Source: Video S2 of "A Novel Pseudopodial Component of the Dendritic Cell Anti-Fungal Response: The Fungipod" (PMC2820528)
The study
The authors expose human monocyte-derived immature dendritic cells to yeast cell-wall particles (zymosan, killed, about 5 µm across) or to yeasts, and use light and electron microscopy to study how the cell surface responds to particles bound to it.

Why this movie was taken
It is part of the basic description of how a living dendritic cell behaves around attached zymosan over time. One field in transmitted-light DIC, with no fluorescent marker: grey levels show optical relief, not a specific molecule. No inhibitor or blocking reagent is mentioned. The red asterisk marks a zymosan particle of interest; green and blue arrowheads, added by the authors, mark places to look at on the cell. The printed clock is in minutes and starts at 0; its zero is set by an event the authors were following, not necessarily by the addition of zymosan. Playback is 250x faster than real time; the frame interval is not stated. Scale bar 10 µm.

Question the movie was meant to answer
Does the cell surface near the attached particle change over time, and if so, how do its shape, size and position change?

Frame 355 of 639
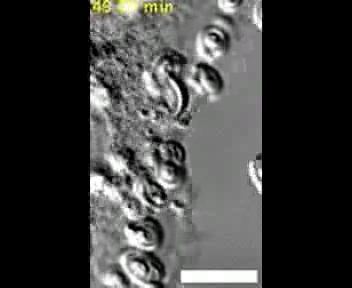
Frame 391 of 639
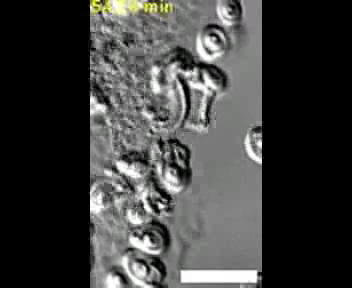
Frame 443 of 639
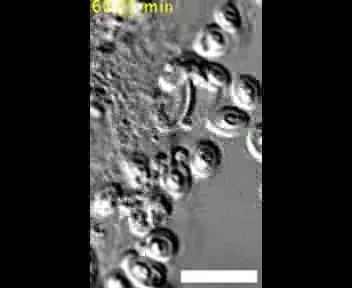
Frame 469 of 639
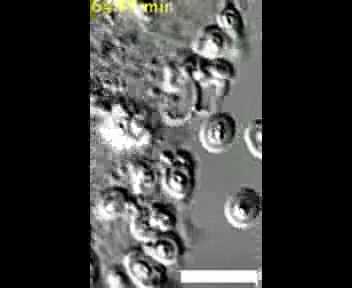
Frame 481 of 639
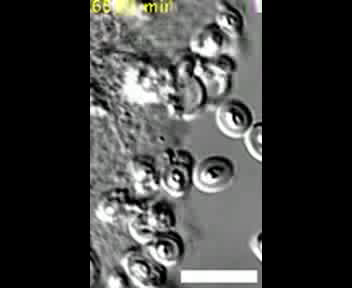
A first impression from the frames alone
One protrusion with two parts: a lasting thick ridge and a thin sheet that repeatedly renews. Seen: from about frame 347 a thick curved ridge persists for more than 20 minutes, while a thinner sheet between it and the particle appears, squares off, becomes patchy, nearly vanishes and returns (frames 365, 391, 402, 420, 438, 456, 469, 497). Inference: two membrane-actin assemblies with different turnover may coexist at one contact, perhaps a bundled or crosslinked base and a branched-actin veil. A classical phagocytic cup is usually described as one advancing rim, so this layered organization needs explaining. Changes in tilt or focus could exaggerate the sheet's disappearance.

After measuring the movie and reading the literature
Two-part protrusion is real; repeated vanishing is unproven
A thick curved ridge and a thinner flap really lie side by side behind one yeast particle for about 20 minutes, but the flap is present in all seven of the video's best-preserved frames, so its repeated vanishing is not established, and the paper already shows it as a maturing fungipod.

The first reader's two-part anatomy is right; the claim that one part repeatedly renews is not established. This is one event in one cell, in transmitted light.

A dendritic cell holds a zymosan particle at its edge. Behind it a thick curved ridge forms an unbroken kymograph trace from about frame 333 to 485, roughly 21 min, and grows out of a rounded rim already present at 251-329. A fainter flap lies between ridge and particle; the whole span goes from about 2.9 to 3.9 um between frames 361 and 433.

The movie is strongly compressed. Blockiness in the cell body, measured away from the flap, drops once every 24 frames, the pattern expected of keyframes. Those are the frames to trust. In 7 of 7 of them between 347 and 511 the flap is visible, with a changing outline. Torn or nearly absent flaps, as at 355, 371 or 437, lie between keyframes. Flap area in frames 339-413 never reaches zero, its deepest dip doubles within one kept frame, and there is no oscillation.

Several tests did not help the compression reading. Flap signal did not follow blockiness or grid alignment, and the flap's limit lay on the coding grid more often in keyframes than elsewhere (57% against 33%). Compression as the cause of each dip is therefore inferred. Keyframes are 3.3 min apart, so faster real retraction and regrowth remains possible; linear ruffles elsewhere are known to form within a minute and cycle.

The source paper identifies the flap. Fig. 1I shows this field with both parts at 50 and 60 min, and the arrow for the growing fungipod points at the flap. The text says early extensions are thin and poorly ordered and mature over 45-60 min, and that some fungipods are ribbons with longitudinal ridges. Video S5 shows bars and thin faces swapping as one fungipod turns. Of five other movies opened, none shows a lasting ridge with a returning sheet.

The ridge is unresolved. Late in the movie it ends at its own upper-left body while the marked particle keeps a separate veil, which suggests a neighbouring fungipod; a thick rib of one ribbon is nearly as likely. Nothing here measures actin, so a bundled base and a branched veil of different turnover is untested. The uncompressed frames would settle the flicker, and a membrane-dye z-stack the ridge.

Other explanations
For the ridge: (1) a second fungipod from a neighbouring particle, about 0.45. For: at 487-601 it ends at its own bright upper-left body while the marked particle keeps a separate veil; several fungipods can share a site (Fig. 6). Against: a single DIC plane cannot trace its root. (2) A thick rib or folded edge of one ribbon-like fungipod, about 0.4. For: Fig. 1D ribbon with longitudinal ridges; the 2.8-3.9 um span lies within the published 0.92-4.6 um contact width range, though above the 1.8 um mean; S5. Against: the parts move partly independently. (3) Two actin assemblies of different turnover at one contact, about 0.1. For: unequal contrast and steadiness. Against: no actin marker, no renewal shown; the paper describes a cortactin sheath round an F-actin core.
For the flicker: (4) real retraction and regrowth faster than 3.3 min, about 0.2; not excluded by keyframes, and the null correlations with blockiness leave it open. (5) Focus or tilt, about 0.15 as main cause; ridge and flap scores correlate weakly (r 0.12), which argues against a common focus shift.

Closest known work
PMC2820528 (opened; source) is nearest: same field and structure, called a maturing fungipod, thin early form and ridged ribbons reported; it does not describe sheet renewal. PMC11507850 (review, opened in part): linear ruffles have column-like spikes and veils and persistently form and disassemble, forming within 1 min; 'tent pole' ruffles have stiff extensions holding an F-actin sheet. Same: rib plus veil, with cycling. Differs: no yeast contact or fungipod in the passages read. PMC8355319 and PMC3029235 (abstract openings only, not opened): 3D ruffle shapes; zymosan-induced protrusion in neutrophils. A search for 'fungipod' returned only the source. Left as new: only the unproven idea that flap and ridge of a fungipod remodel at different rates.

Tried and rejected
Blockiness v flap signal: null. Flap area v grid alignment: null. Grid alignment in keyframes v others: opposite to the simple compression prediction (57% v 33%), so dropped as proof; a neighbouring attached zymosan also ends on the grid in 60% of rows. Edge-coverage score saturated. Flat-block fraction did not separate frames. Simple outer-edge finder sometimes locked on to the flap interior; its positions are not used. No repeated frames among the kept frames. Edge score by a 3-frame phase (103, 107, 84) is not relied on.

